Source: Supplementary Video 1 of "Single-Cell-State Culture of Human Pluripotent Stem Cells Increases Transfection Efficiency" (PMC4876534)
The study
The authors grow human pluripotent stem cells (embryonic and induced lines) dispersed as single cells instead of in tightly packed colonies, deliver plasmid DNA or mRNA with non-liposomal reagents, and test gene transfer and, separately, TALEN gene editing.

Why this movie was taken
It is one of two videos cited for eGFP expression after plasmid DNA or mRNA transfection. This one is most likely the plasmid DNA video (from file order and text; the file's caption does not say). The cells are probably the embryonic line H1 on a Pluripro MATRIX-coated dish, with the eGFP plasmid (CSII-EF-EGFP) delivered by FuGENE HD; the line is not stated for the video. Single panel: a grey transmitted-light image of the cells with green overlaid; green is eGFP made from the introduced gene. The red clock runs from 0:00 to 23:30, most likely hours:minutes; whether zero is the moment the reagent was added is not stated. No scale bar is visible.

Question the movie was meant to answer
Does eGFP signal change in the cells over about a day, when and in which cells, and how does brightness compare from cell to cell?

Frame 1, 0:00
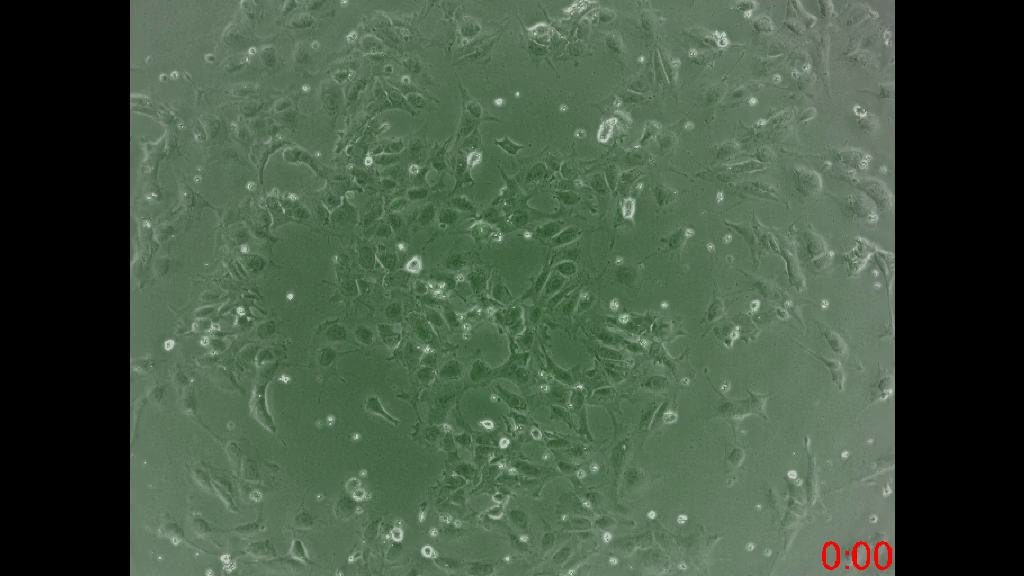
Human pluripotent stem cells are growing here as a loose layer of single cells rather than a packed colony, so most of them expose free membrane to the transfection complexes. They lie flat and polygonal or spindle-shaped, extend thin processes to neighbours and leave bare matrix between groups, which shows they are well attached. The rounded, refractile bodies scattered among them are probably dividing cells, dying or detached cells, and debris; one frame cannot separate these.

If this is the plasmid experiment, the reagent packs DNA into particles that cells generally take up by endocytosis. The DNA must then escape the endosome and enter the nucleus, often helped by nuclear envelope breakdown at mitosis, before the EF promoter can drive eGFP mRNA; the protein must then fold and mature its chromophore. Each step loses DNA or adds delay, so neighbours can end up with very different eGFP levels. The movie probes that timing and spread.

At clock zero almost no cell has clear eGFP. A few cells and specks in the central cluster look slightly brighter, which could be early expression or autofluorescence. The broad haze also covers cell-free matrix, so it is background rather than expression.

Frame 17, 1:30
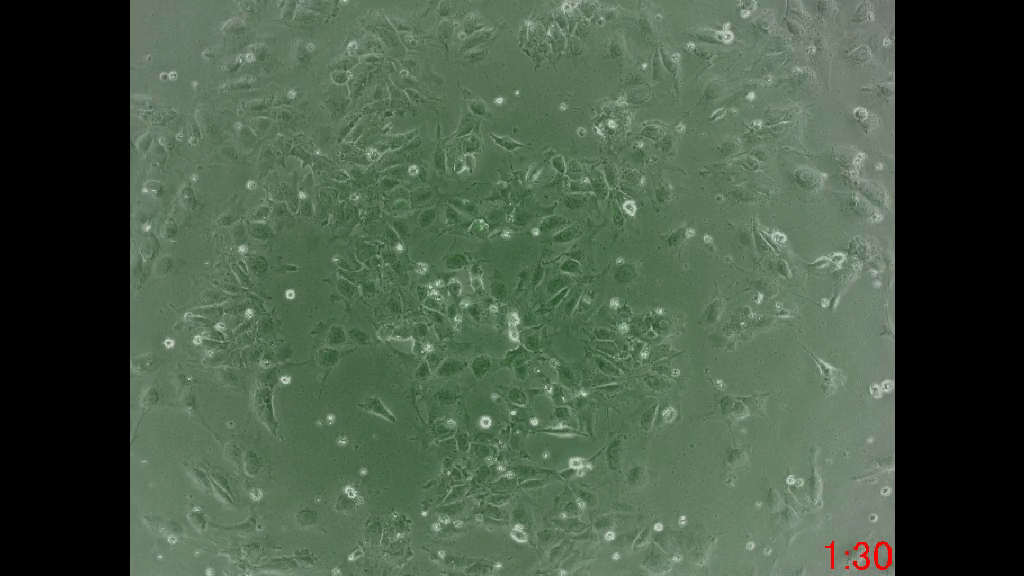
The cells are actively remodelling their shape and contacts, but eGFP has not clearly switched on. Around the gaps in the central cluster, cells spread broad, bright-edged sheets over bare matrix and withdraw them between 30-minute time points, probably through actin-driven protrusion and actomyosin contraction. With few tight neighbours to hold them, single cells can do this freely.

Beside a central gap, a cell that pulls in its edge at 0:30 is one rounded, refractile body at 1:00 and two touching bodies by 1:30. That order fits mitotic rounding and cleavage, though chromosomes are not visible and stress contraction could look similar. In the upper part of the cluster, another refractile cell gives way to a flatter, ruffled patch, as a respreading cell would.

The bright speck in the cluster keeps the level it had at clock zero and does not spread into a whole-cell signal, which favours autofluorescence or debris. A few central cells look marginally brighter in the eGFP channel, too little to separate from the haze. If DNA has been delivered, uptake, nuclear entry or eGFP maturation could still be limiting.

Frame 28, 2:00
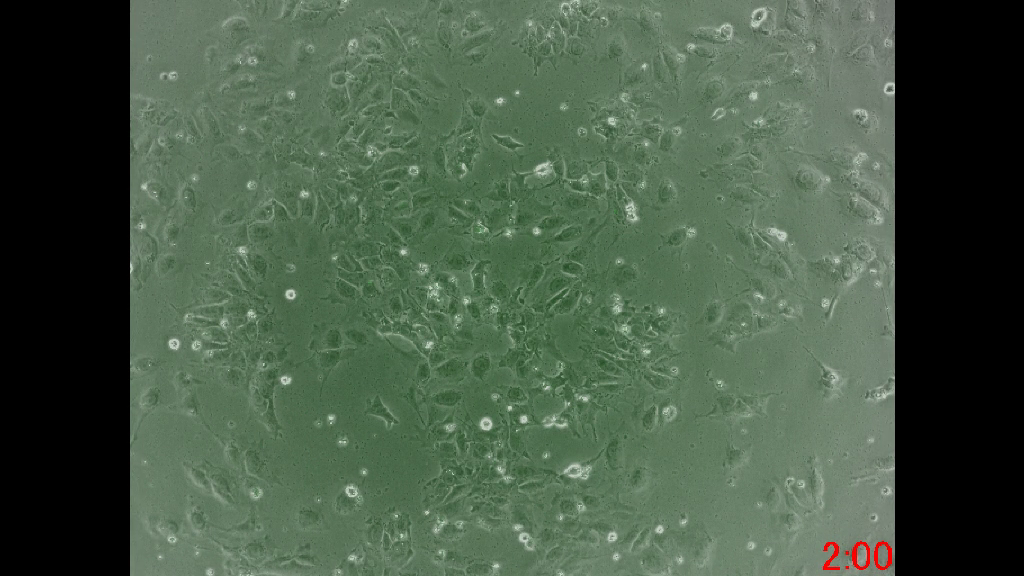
The cells keep switching between rounded and spread states, still without clear eGFP onset. The paired bodies beside the central gap have given way to low, ruffled cells at the same place. Rounding, cleavage and flattening in that order make division the best reading, with daughters now rebuilding focal adhesions. At the upper right edge, a cell has pulled in and rounded into a single refractile oval, as at entry to mitosis. The bright cell at the cluster's upper right, round until 1:30, is now two ragged, stacked lobes, which fits cleavage, though blebbing could look similar.

A long flat cell lower in the cluster has shortened into compact bright bodies, and a new refractile cell has rounded up near the cluster's upper edge. The isolated cell on bare matrix has gone from a spindle to a several-armed shape, so it is probably testing new directions with actin-driven protrusions.

The specks in the eGFP channel, including one beside the lobed cell, hold the level they had at 0:30 and fill no cell, so autofluorescence remains likely and productive expression unproven.

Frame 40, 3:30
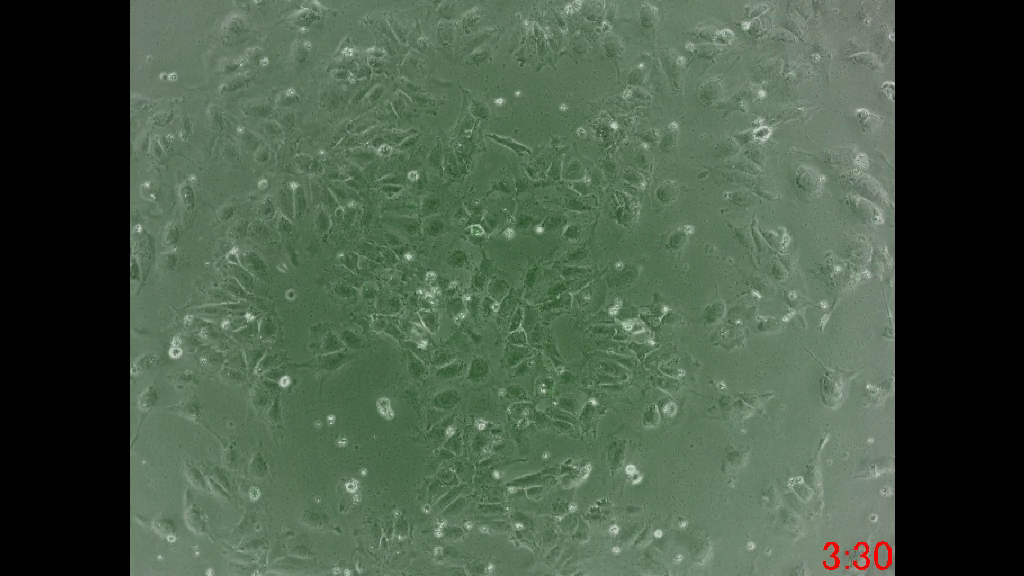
Division now looks likely at several places. At the upper right edge, the oval that rounded at 2:00 gives way to low, ruffled bodies at 2:30 and two flat, adjoining cells by 3:00, as respreading daughters would. Near the cluster's lower right edge, a bright round cell appears at 3:00 and becomes two adjoining refractile bodies by 3:30. The two lobes at the cluster's upper right have flattened into spread cells, which also fits daughters and argues against death there. No chromosomes are visible, so blebbing or a chance neighbour cannot be excluded in any single case. For plasmid DNA these divisions matter, because the nuclear envelope comes apart and re-forms around whatever lies near the chromosomes.

The isolated cell on bare matrix keeps its arms until 2:30, narrows by 3:00 and is compact and refractile by 3:30. It has released its adhesions and contracted, either entering mitosis or responding to stress. Conversely, the bright cell at the cluster's upper edge has flattened.

One flat cell in the central cluster looks slightly brighter in the eGFP channel from 3:00, but too close to the haze to call onset.

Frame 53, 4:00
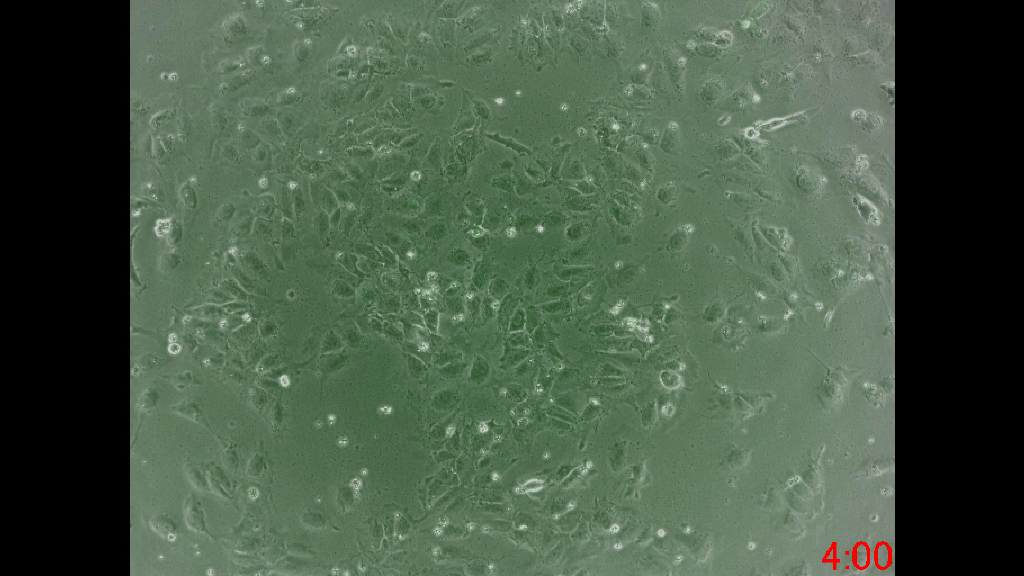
The first eGFP is probably appearing in two sister cells. At the upper right edge, outside the dense cluster and its haze, the two flat, adjoining cells left by the body that rounded at 2:00 both carry a faint signal along their bodies that was not apparent at 3:30. Paired onset about two hours after a likely division fits plasmid that entered both daughter nuclei at mitosis. In HeLa and U2OS cells, an EF1α-driven plasmid was expressed only after mitosis, typically 2–5 hours after chromosome segregation and about equally in both daughters (PMC8776997). mRNA would not need division, so this is a clue rather than proof. The speckled body beside the central gap is no brighter than at clock zero, which favours autofluorescence, and other cells remain dark.

The adjoining refractile bodies at the cluster's lower right edge have given way to low, ruffled cells, supporting mitosis followed by daughter respreading, though detachment remains possible. The compact isolated cell has instead left only two small bright bodies, more like shrinkage and fragmentation than healthy daughters. Elsewhere, a long flat cell low in the cluster has contracted into a bright spindle, while a many-armed cell to its upper right has become elongated, probably by actomyosin contraction and adhesion release.

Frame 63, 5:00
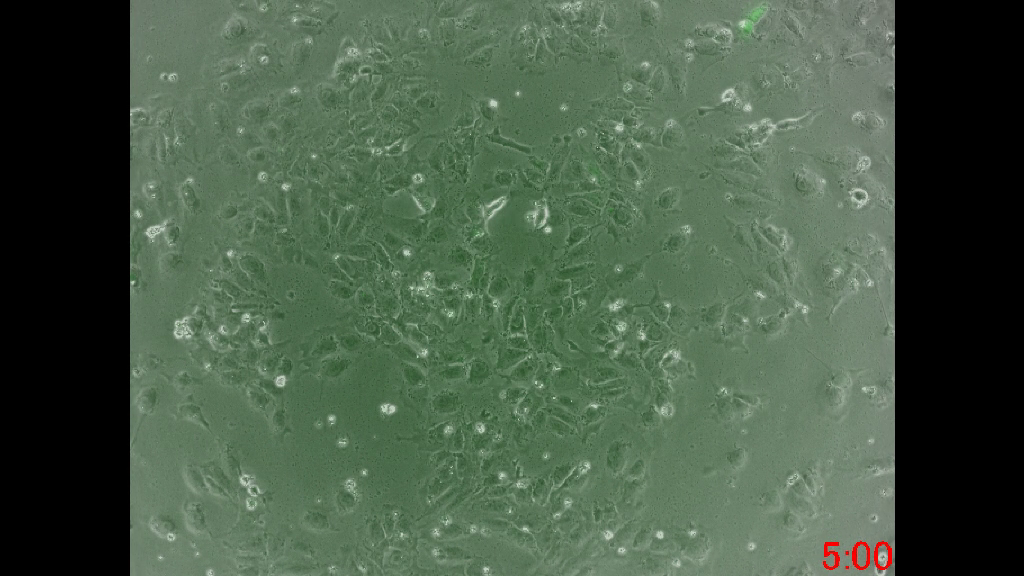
Two adjoining cells are now making eGFP. The likely sisters at the upper right edge brighten at 4:30 and again by 5:00, their signal filling both cell bodies on either side of a visible boundary and standing well above its surroundings. This confirms the onset suggested at 4:00 and makes autofluorescence unlikely. Such a rise is expected if many templates are being translated while earlier eGFP molecules mature. Fainter patches have appeared in the upper right of the central cluster, perhaps later or weaker expressors. The old speck beside the central gap is unchanged, so it is probably not expression.

Most cells stay dark but mobile. Between 4:30 and 5:00, cells around the central gap contract into bright, refractile forms and expose more matrix, while the bright spindle low in the cluster has flattened again, so its contraction was reversible. At lower left, a cell that was flat at 4:00 is rounded at 4:30 and two equal, touching bodies by 5:00, beside a refractile body already there; this fits mitosis well. At the far left, a contracting cell and older refractile bodies form a many-lobed cluster, through division or blebbing.

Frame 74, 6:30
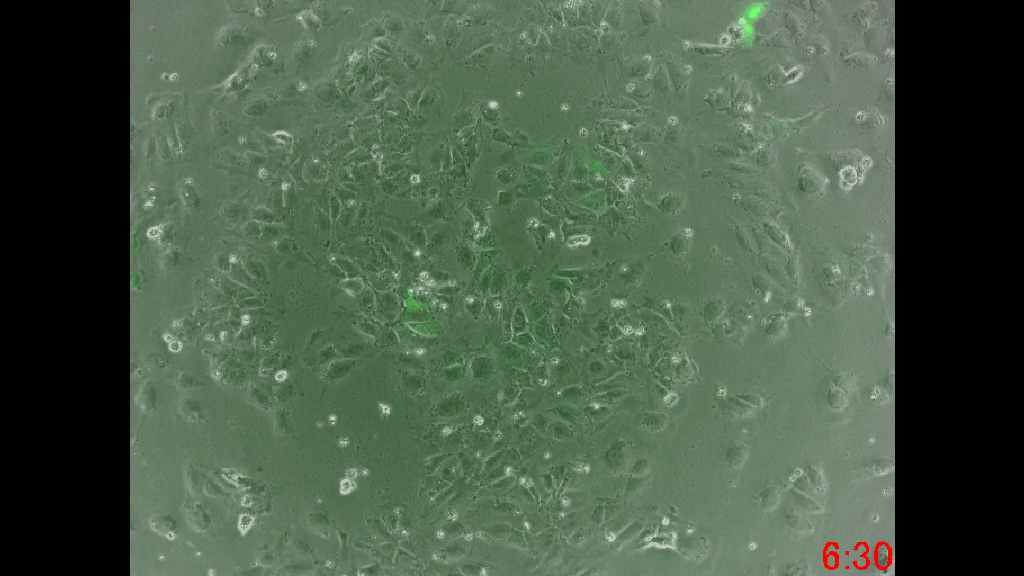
EGFP expression is spreading to more cells, each on its own schedule. Two neighbouring cells in the left-central cluster, not distinguishable from the haze at 5:30, are faintly positive at 6:00 and clearly filled with eGFP by 6:30. They may be sisters that inherited DNA from one transfected parent, but no division of a parent cell is clearly visible there, so separate uptake is equally possible. The weak patches in the cluster's upper right now follow whole cell outlines, supporting real expression there, and cells at the far left edge have brightened too. The first pair keeps brightening, so eGFP synthesis and maturation are outpacing loss. Most cells remain dark.

Dark cells go on dividing. The two bodies at lower left have flattened by 5:30, as daughters would. At the far right, a round cell becomes two bodies joined at a waist at 5:30, then a lobed, refractile mass by 6:30. Beside the central gap, one contracted cell has flattened by 5:30, and another is a bright spindle at 6:00 and a short, refractile, two-ended body by 6:30, perhaps dividing, though stress contraction would look similar.

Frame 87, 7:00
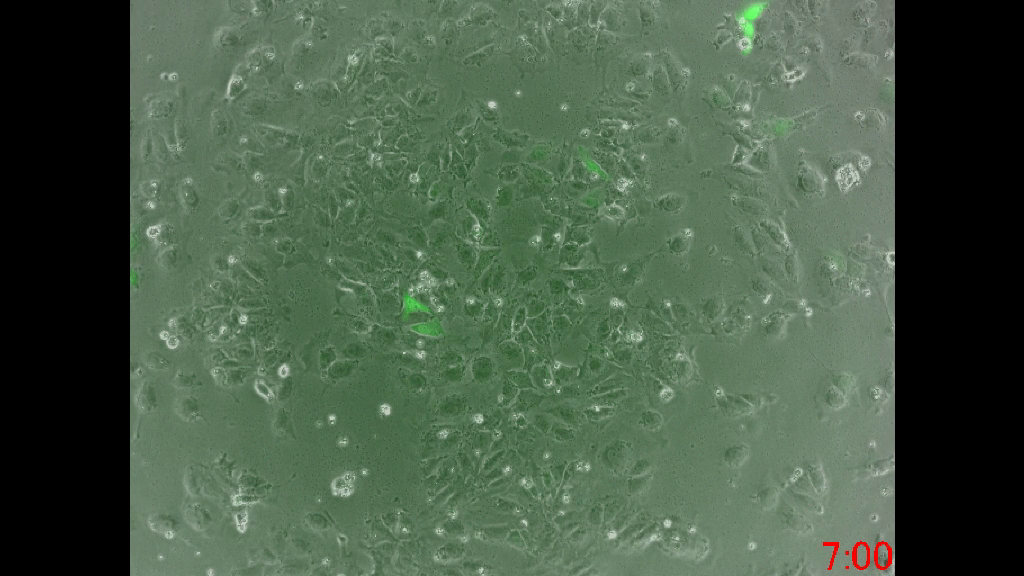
More cells are turning on eGFP while the recent starters accumulate it quickly. The left-central pair both brighten within this half hour while staying spread, so new protein is a better explanation than a contracting cell concentrating what it already had. The triangular cell leads its neighbour. Their near-parallel rise suits sisters sharing inherited DNA, but does not exclude separate uptake. The narrow cell in the cluster's upper right also strengthens. To the right of the cluster, a cell beside a dark, long-armed neighbour is now weakly filled with eGFP, another late or low expressor.

The short, two-ended body beside the central gap has given way to two low, spread cells, which fits daughters flattening after division, though recovery from contraction by neighbouring cells is possible. At the far right, the dark paired bodies have become a mass of small refractile blebs. Blebbing can precede apoptosis, but daughters can also bleb while they respread, so their fate is open. A beaded body at the cluster's lower right has stayed rounded since clock zero and is probably dead material. Neither shows clear eGFP, so they say nothing about expression and death.

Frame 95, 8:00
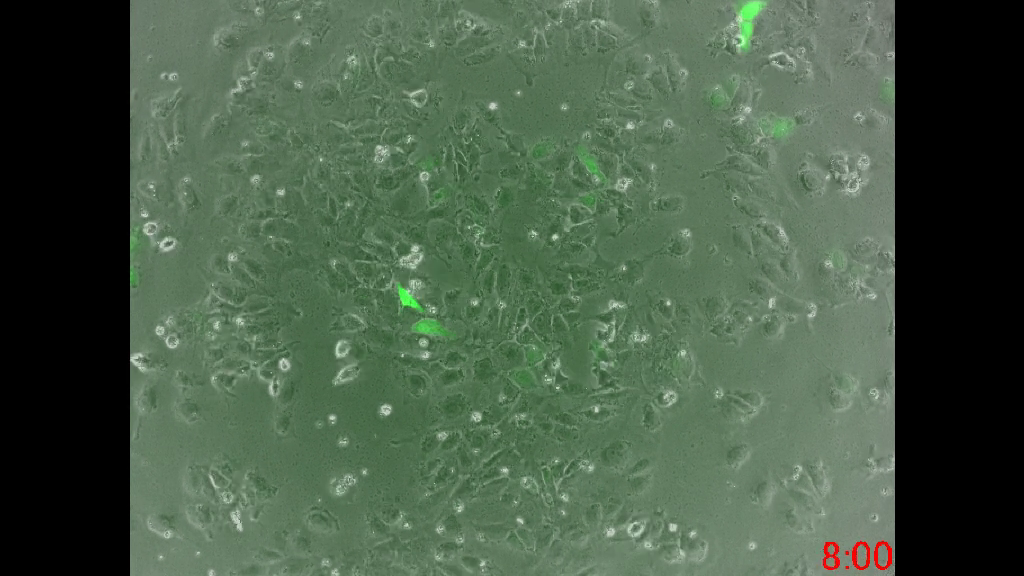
The set of eGFP-making cells is widening, with dim starters joining well behind the leaders. Two neighbouring flat cells low in the central cluster are weakly filled by 8:00, and faint cells in its upper left become easier to separate from the haze. The expressor beside the long-armed cell to the right of the cluster and another neighbour have also strengthened. Staggered starts like these fit each cell completing DNA escape and nuclear entry on its own schedule, though some may simply have received less template.

In the left-central pair, the triangular cell brightens by 7:30 without changing shape, so it is accumulating protein. It then narrows to a spindle by 8:00, when thicker cytoplasm could add to its brightness. Its partner extends a thin tail at 7:30 and partly withdraws it, so both expressors remain motile.

Dark cells remodel too: two at the cluster's lower left edge contract into refractile bodies, and cells at its lower right pull back around a newly opened gap. At the far right, the blebs resolve into one rounded body at 7:30 and two ruffled parts by 8:00, which suggests respreading more than fragmentation.

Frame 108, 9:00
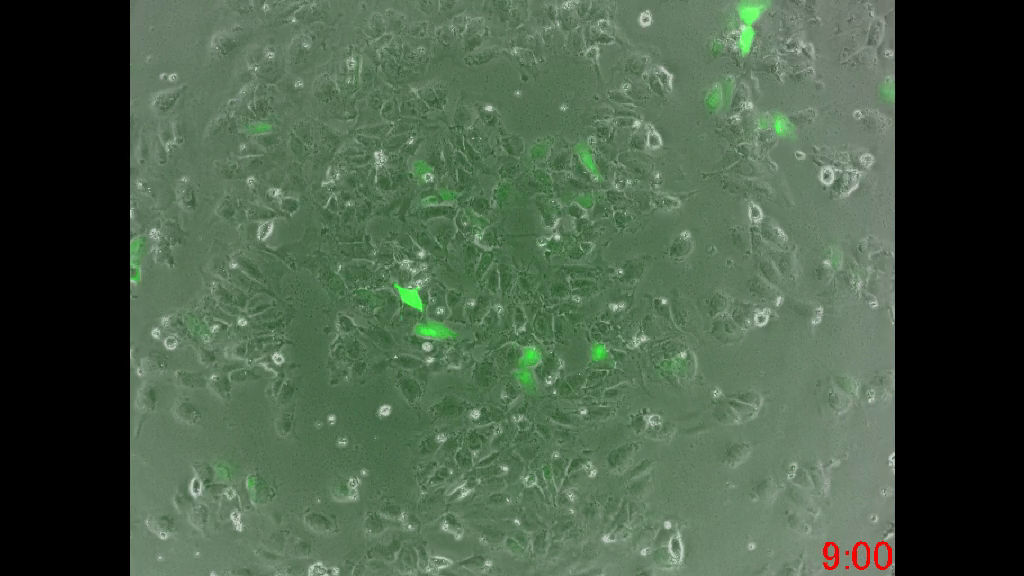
Late starters are now filling with eGFP quickly. The two flat cells low in the central cluster strengthen by 8:30 and are bright by 9:00, as does a cell beside the gap at the cluster's lower right. They climb roughly twice as steeply on this display as the first pair did. All three become more compact, so thicker cytoplasm probably adds to a real gain in protein. A flat cell at the cluster's upper left and two at lower left are faint at 8:30 and clear by 9:00. The lower-left two lie close to where a cell appeared to divide between 4:30 and 5:30, so one or both may be its daughters, though neighbours mix there.

The triangular cell broadens again and stays at the display ceiling it reached at 8:00, so the movie can no longer show whether it is still gaining. The first pair remains two bright cells meeting at a narrow waist.

The contracted dark pair at lower left gives way to low, spread cells, suggesting respreading, and the lower-right gap largely closes as cells move back over matrix. At the far right, the cell that blebbed has flattened with a ruffled, attached edge, so its blebbing was survivable.

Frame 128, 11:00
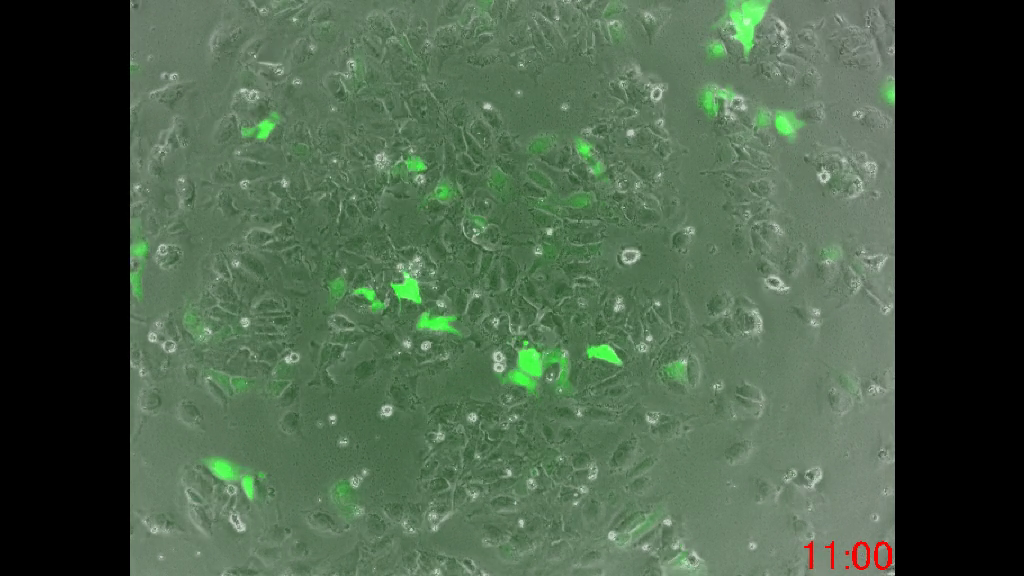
Expressing cells are accumulating eGFP faster than they lose it, while new ones still join. The two cells low in the cluster and the cell near the lower-right gap brighten strongly and reach the display ceiling by 9:30. The last then spreads into a wedge by 10:00; clipping means its unchanged brightness cannot show whether synthesis kept pace. The lower-left pair goes from faint to bright by about 10:30, its two cells staying spread or tapering rather than rounding, so new protein probably dominates there. Cells left of the triangular expressor, and one beside the bright low pair, are fresh starters, so DNA or mRNA is probably still becoming available in some cells.

The first pair's waist is lost in one broad shape as another expressor brightens against it and all three saturate, so boundaries between these neighbours are hidden. In the low pair, by contrast, a bright boundary still marks two cells. The narrow upper-right expressor shows two lobes at 11:00, through division, cytoplasmic retraction or a cell lying across it.

Beside the bright low pair, a dark round cell at 10:30 becomes two adjoining bodies by 11:00, which fits mitosis. Most cells remain dark.

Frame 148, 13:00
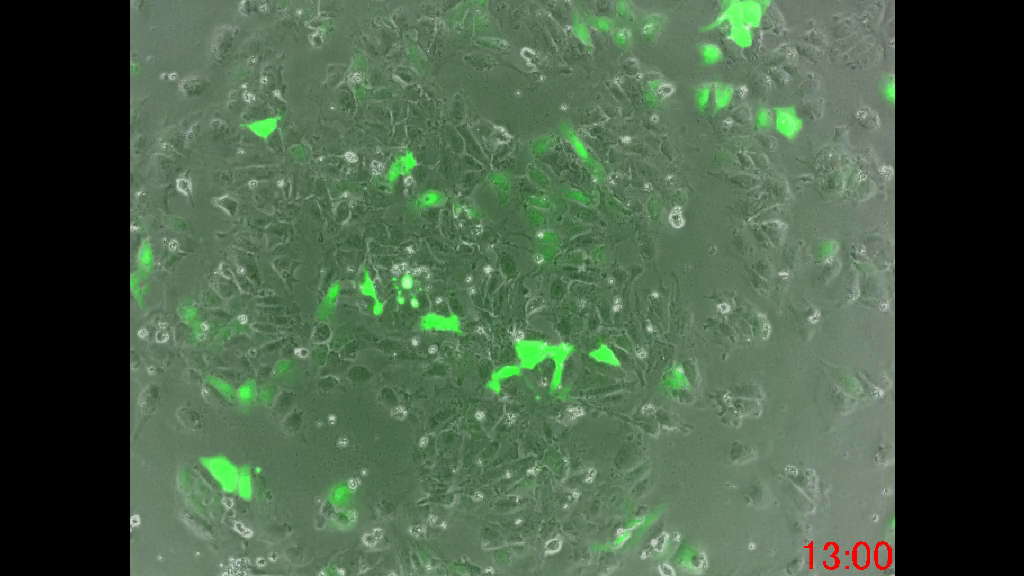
A strong expressor now appears to die while others keep accumulating eGFP. The triangular cell is compact but whole at 11:30; by 12:00 it has become a refractile body trailing small eGFP-filled beads, which round up and stay separate through 13:00. This fits apoptosis, with actomyosin blebbing splitting the cytoplasm into membrane-bound fragments. Retained eGFP means the fragments have not simply leaked their contents, as early lysis would cause. Transfection stress, eGFP load or loss of neighbour support could contribute, but its equally bright partner remains spread, so brightness alone does not predict death.

The starter beside the bright low pair climbs to near their level by 12:00, while the pair's lower cell stretches away from its sister-like neighbour, still separated from it by a visible boundary, so high expressors remain motile. Cells at the top edge, barely above the haze at 11:00, are plainly filled by 13:00, so late and slow accumulation continues.

The narrow upper-right expressor is one elongated outline again, brightest in its upper part, making division unlikely. The dark paired bodies give way by 11:30 to low, ruffled outlines, as respreading daughters would.

